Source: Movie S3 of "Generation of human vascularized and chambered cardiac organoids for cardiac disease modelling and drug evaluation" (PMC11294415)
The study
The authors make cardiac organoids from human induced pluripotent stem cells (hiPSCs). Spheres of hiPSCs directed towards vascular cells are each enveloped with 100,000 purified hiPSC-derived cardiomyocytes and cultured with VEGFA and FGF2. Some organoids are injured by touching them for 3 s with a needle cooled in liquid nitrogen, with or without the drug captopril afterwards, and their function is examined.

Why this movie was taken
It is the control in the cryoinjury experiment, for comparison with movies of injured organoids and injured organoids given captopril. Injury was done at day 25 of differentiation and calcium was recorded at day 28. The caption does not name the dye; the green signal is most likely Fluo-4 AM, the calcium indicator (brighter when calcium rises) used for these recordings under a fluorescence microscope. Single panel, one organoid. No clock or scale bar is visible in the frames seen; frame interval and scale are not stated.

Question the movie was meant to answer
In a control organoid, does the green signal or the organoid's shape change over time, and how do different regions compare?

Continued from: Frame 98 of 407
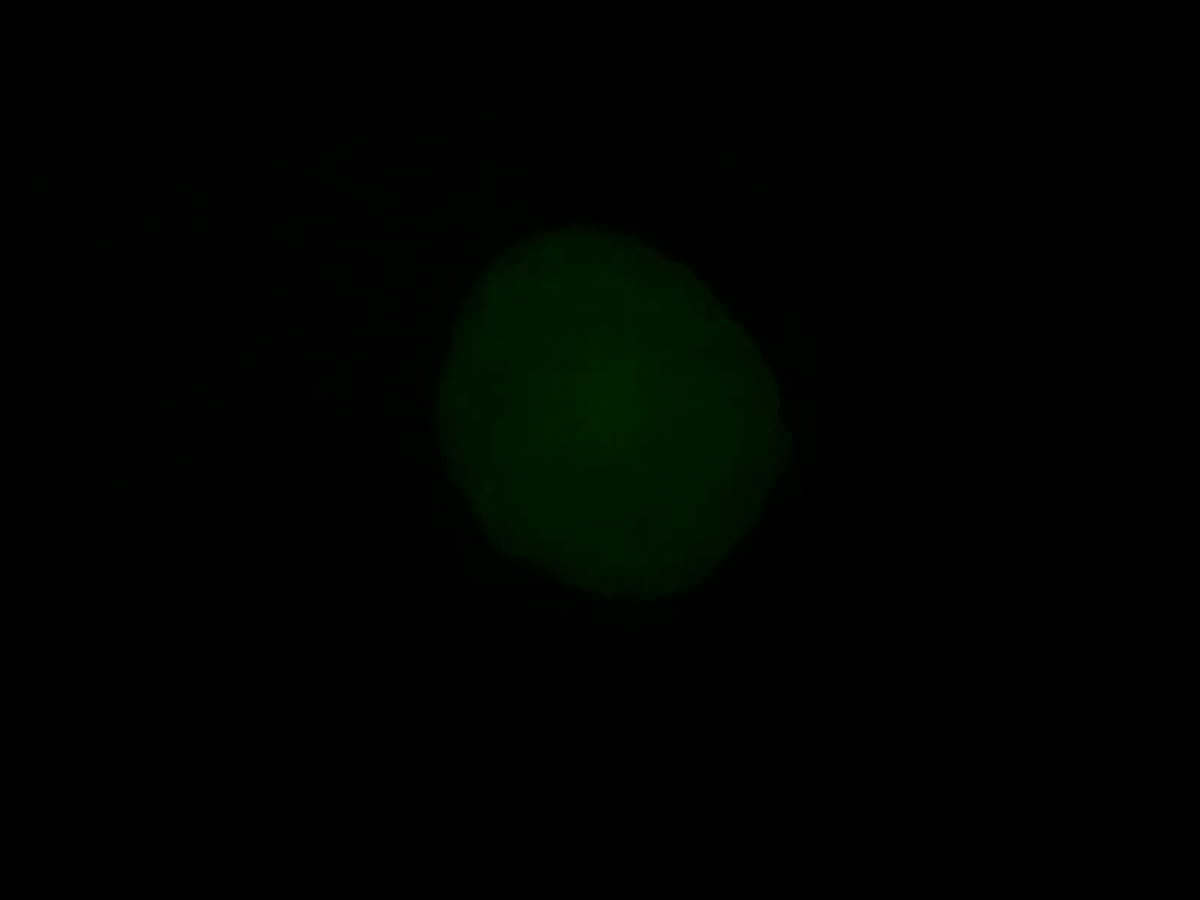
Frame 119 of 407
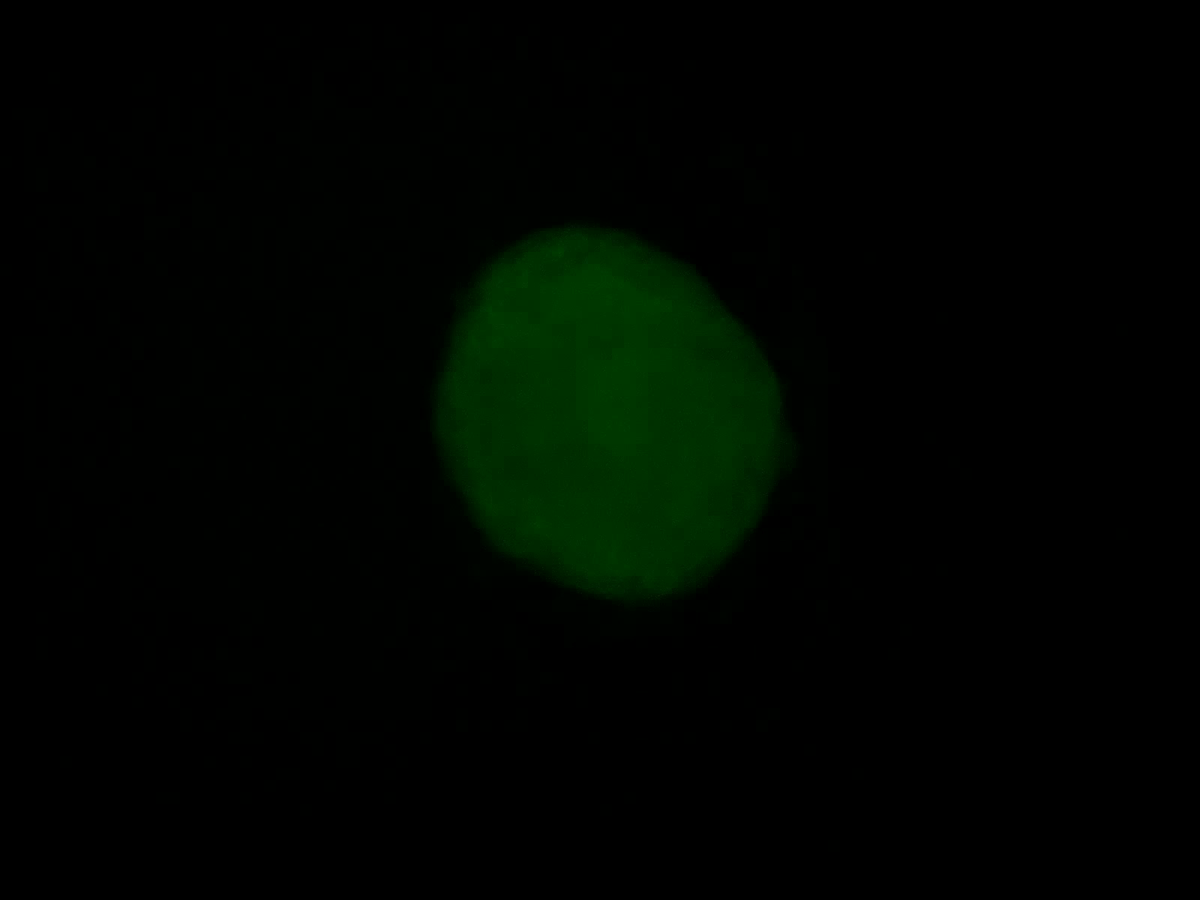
The cardiomyocytes have fired a fourth spontaneous beat and already removed about half of its calcium signal. The indicator stays at rest through frame 108, is slightly raised across the whole organoid at frame 109, several-fold higher at frame 112 and brightest at frames 114–115. Frames 109–111 are one held image, so the upstroke is not stretched: from that image on, calcium climbs in about four frames, as in the first beat. The interval is about 32 frames, so pacing stays close to the earlier 31 and 34.

At the start of the rise the side opposite the bulge is ahead and the flank between the bulge and the brighter end is behind, as in the first two beats. Excitation probably keeps taking the same route, from one stable early site through gap junctions, with the whole visible face recruited in well under a frame.

The signal loses about half its brightness between frames 115 and 119, exaggerated by another held image at the end. SERCA and the exchanger are probably clearing the load, still unfinished. The bright end and spots recur, and no contraction is clear.

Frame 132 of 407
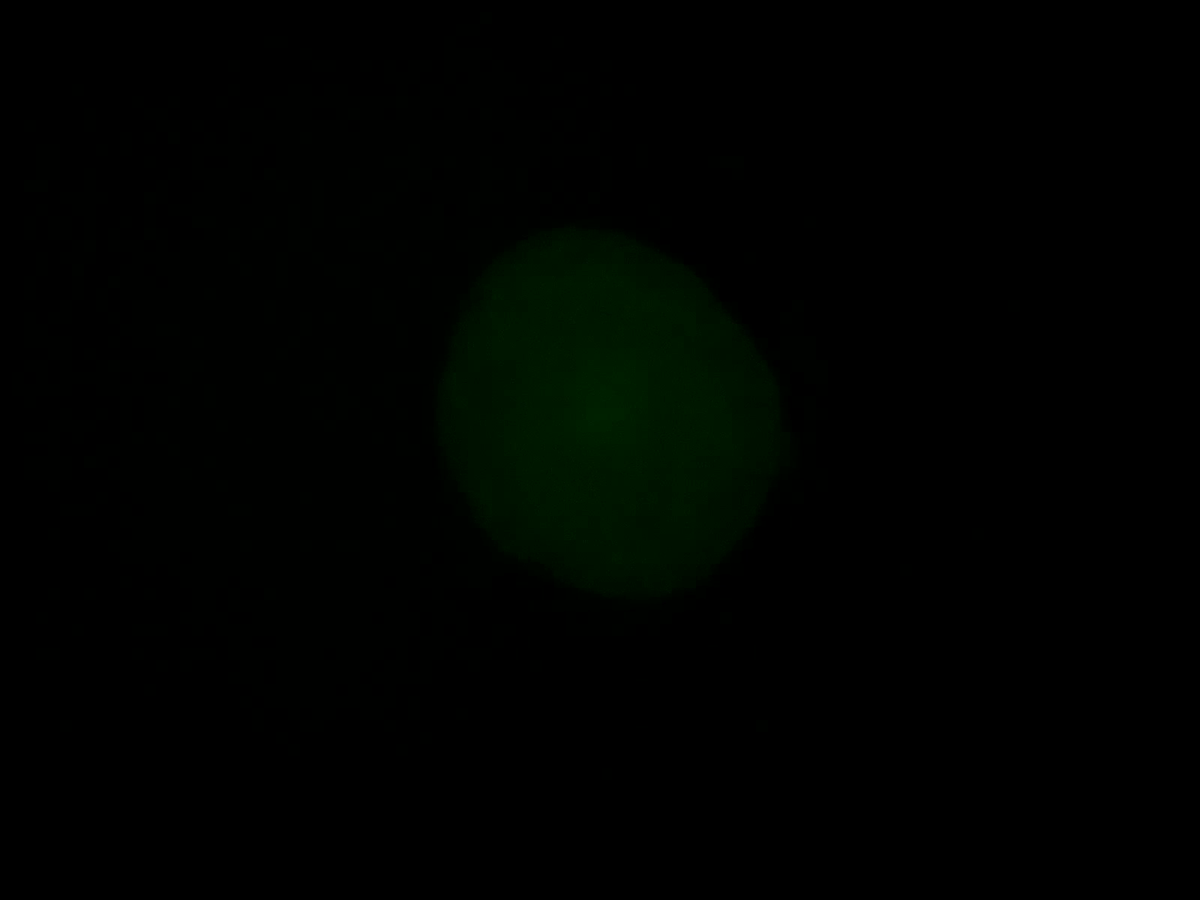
The cardiomyocytes have cleared the calcium of the fourth beat and are resting again. The indicator falls steadily from frame 119 through frame 128 and is near its resting level by frames 130–132. Recovery takes about 13–15 frames from the brightest level, close to the earlier beats, as expected if SERCA and the exchanger remove a similar load in the same way each time.

The pause at frames 119–121 is one image held for three frames; the fine pattern across the tissue is identical in them. Either side of it the fall is smooth, so it gives no evidence for a late phase of calcium entry.

All regions fade together, including the bright end and the flank that starts late, and the central glow stands out again. No sector holds calcium, no fifth beat has begun, and the outline shows no clear mechanical relaxation.

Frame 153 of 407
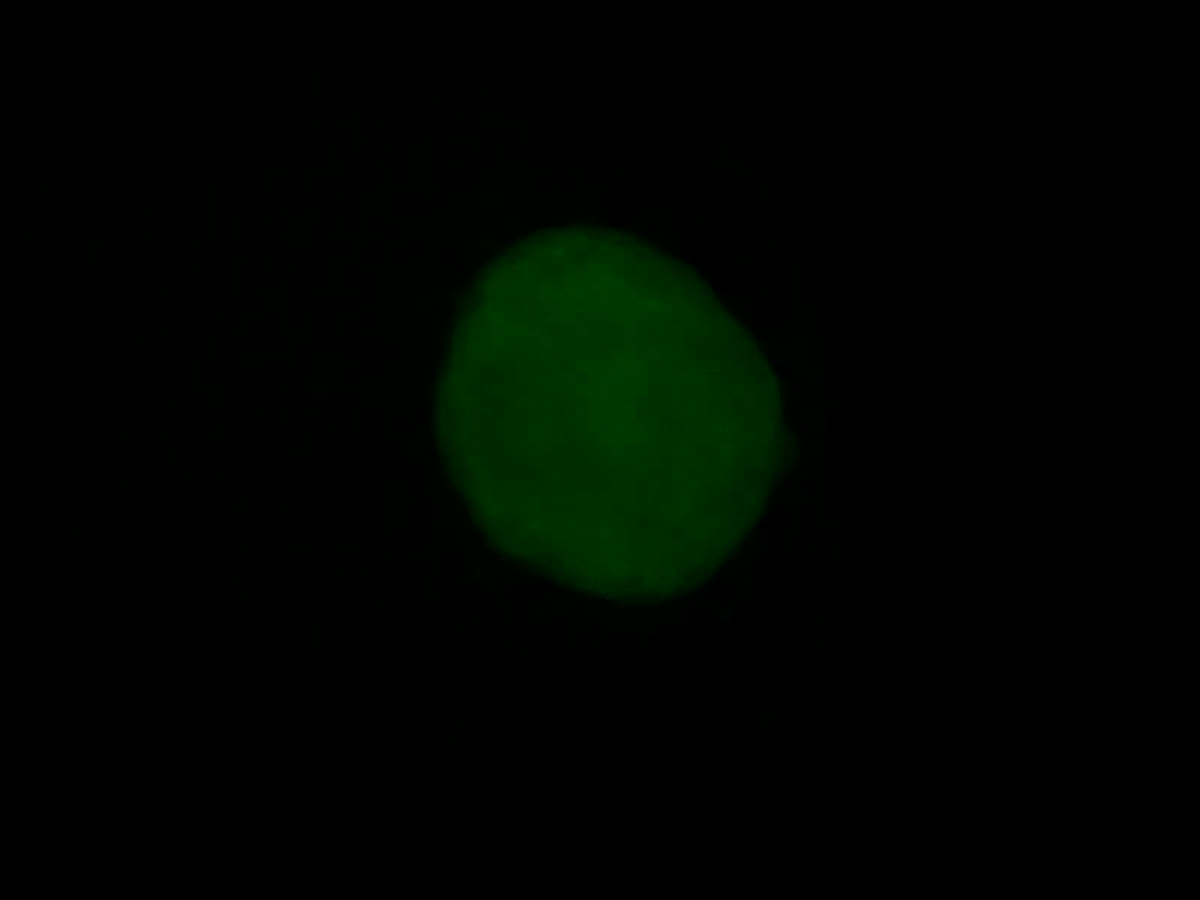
The cardiomyocytes have fired a fifth spontaneous beat and are partway through clearing its calcium. The indicator stays at rest, dimming slightly, through frame 142, is raised across the whole organoid at frame 143 and is brightest at frames 146–147. The beat comes about 32 frames after the fourth, the same spacing as the one before, so pacing is fairly regular. In the partial rise at frame 143 the side opposite the bulge is again ahead of the flank between bulge and bright end, so excitation probably follows the same path each time, through gap junctions.

The signal seems to drop abruptly at frame 149, but frames 149–151 are one held image. Allowing for that, it declines smoothly to about half its maximum by frame 153, as SERCA and the exchanger remove the load.

The faint bulge on one flank brightens and dims with the main body. It may contain coupled cardiomyocytes, although light scattered from the body could mimic this. The bright end and spots recur, no sector is silent, and the outline shows no clear contraction.

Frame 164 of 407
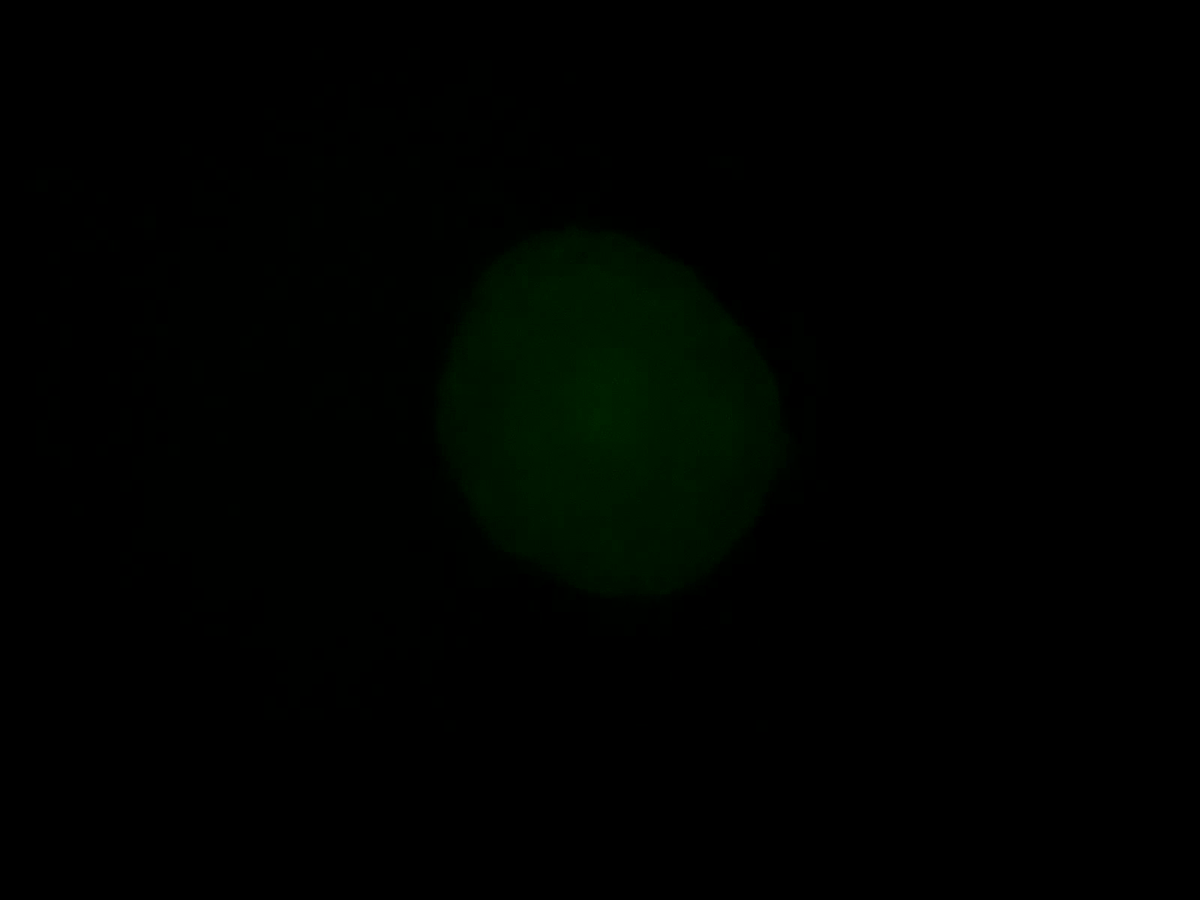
The cardiomyocytes have finished clearing the fifth beat's calcium and are back at rest. The indicator falls steadily from frame 153 to about frame 159, then only creeps down through frame 164. The descent from the brightest level at frames 146–147 again takes about thirteen frames, so removal, probably mainly by SERCA with help from the exchanger, has kept a similar pace over five beats. Resting calcium shows no obvious build-up.

The bright end loses its advantage as the beat ends, and by frame 157 the centre stands out. The centre itself still dims between frames 153 and 164, so its glow probably combines a constant background with signal from beating cardiomyocytes above or below the core. Its late prominence therefore need not mean slower clearance there.

No sector retains raised calcium, the bulge fades with the body, and no sixth upstroke or clear mechanical relaxation is visible.

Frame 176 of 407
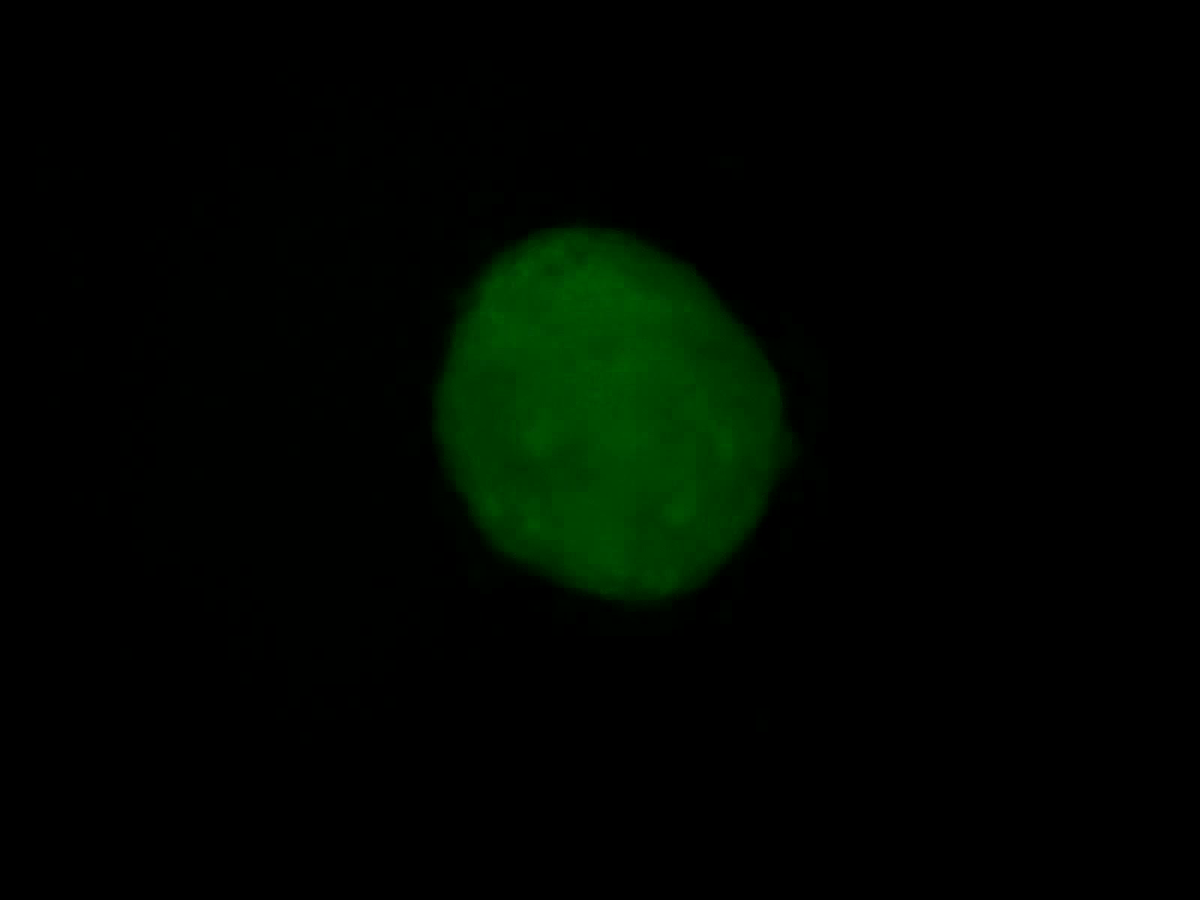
The cardiomyocytes have fired a sixth spontaneous beat. Their resting calcium only creeps down through frame 174, then the indicator is slightly raised at frame 175 and several-fold higher across the whole organoid by frame 176, with no slow ramp beforehand. This fits action potentials opening L-type channels and triggering sarcoplasmic reticulum release almost together.

At frame 175 the side opposite the bulge leads and the flank between the bulge and the bright end trails, as in earlier beats. That repeated order suggests a stable early site, with gap junctions probably carrying excitation across the tissue in a fraction of a frame.

The beat follows the fifth by about 32 frames, the third interval in a row of that length, so the pacemaking cells are now keeping a steady rhythm.

The bright end and scattered spots recur, and the small bulge brightens too, so the regional pattern looks stable. No sector stays silent. Whether this is the peak is unknown, and the slightly fuller-looking edge is probably just brighter signal, not expansion; contraction remains unclear.

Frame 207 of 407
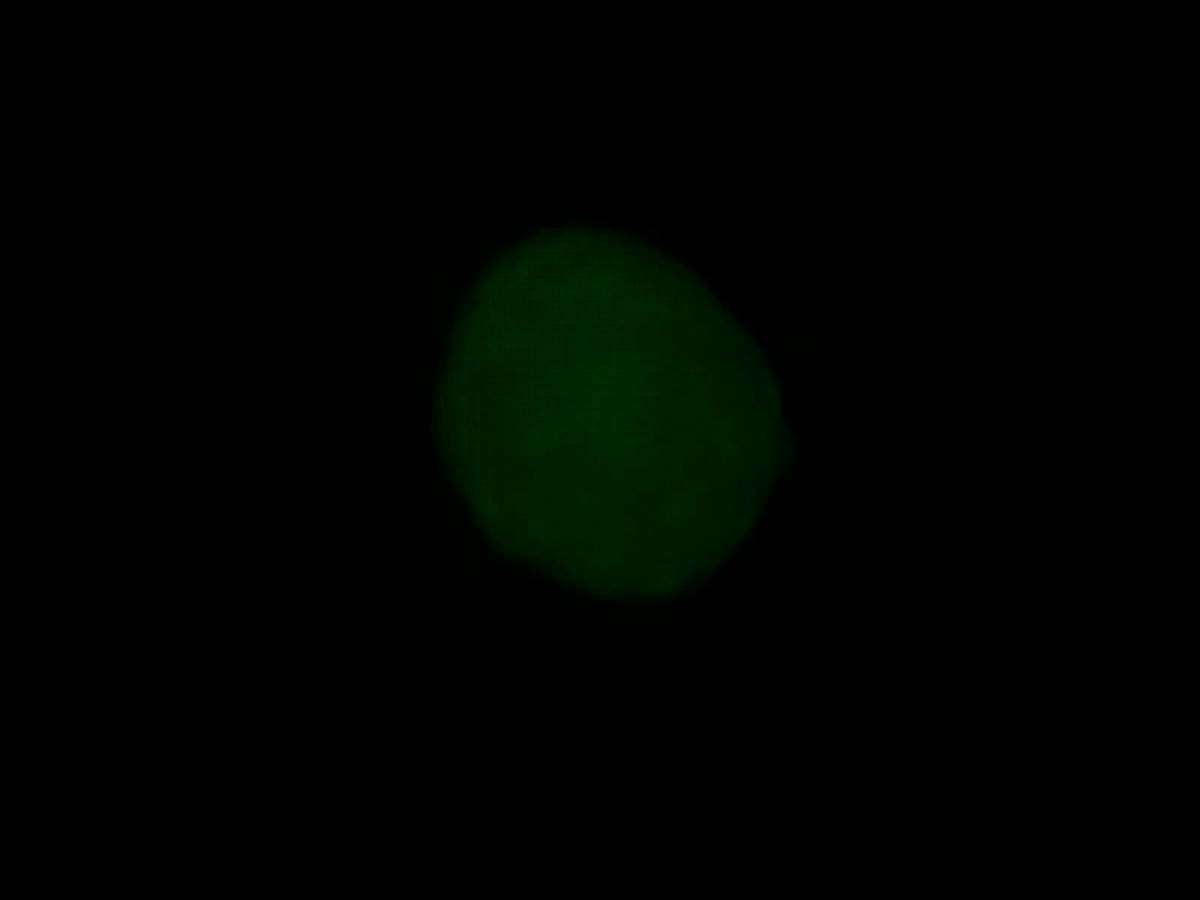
The cardiomyocytes completed their sixth beat, cleared its calcium and have begun a seventh. The indicator is brightest at frame 178, so frame 176 caught the upstroke. It loses more than half its brightness by frame 186, then fades more slowly to its lowest level at frames 205–206. This again fits fast removal of a large load, probably mainly by SERCA, then a slow tail as little calcium remains. Rest is nearly reached by frames 191–197, so clearance keeps its earlier pace.

At frame 207 calcium is modestly raised again across the whole organoid, straight from rest at frame 206, so this is a fresh upstroke, about 32 frames after the sixth. The central glow persists while spots and rim re-emerge around it. The side opposite the bulge is again ahead of the flank between bulge and bright end, which supports one repeated route of excitation, although no pacemaker focus stands out on this face; it could lie at the margin or out of view. No sector stays silent, and the outline still shows no clear contraction.

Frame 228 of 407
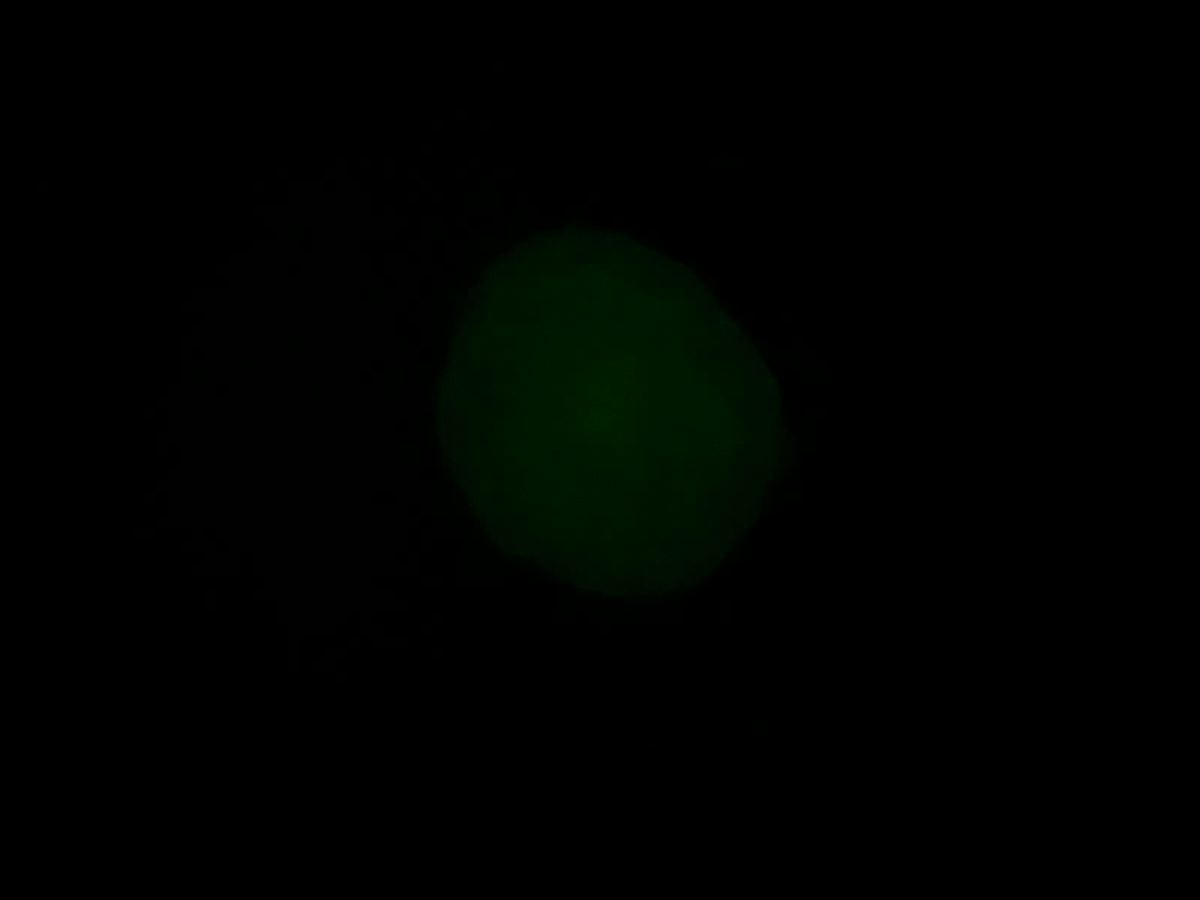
The cardiomyocytes completed their seventh beat and have returned to rest. The indicator rises several-fold from frame 207 to its brightest sampled level at frame 211, confirming that frame 207 caught an upstroke. It loses roughly a third of its brightness by frame 214, keeps falling quickly through about frame 221, and only creeps down between frames 225 and 228. Recovery again takes about fourteen frames, so removal keeps pace after seven beats.

SERCA is probably doing two jobs here: it ends the transient and refills the sarcoplasmic reticulum for the next release. In other cardiac pacemaking cells, the exchanger's export of calcium carries a net inward current that helps bring the membrane to threshold. It may help pace this tissue too, but the indicator cannot show that.

The bright end, spots and small bulge light up at frame 211 and fade with the body, leaving the faint central glow. No sector retains calcium, no eighth beat has begun, and the outline shows no clear contraction.

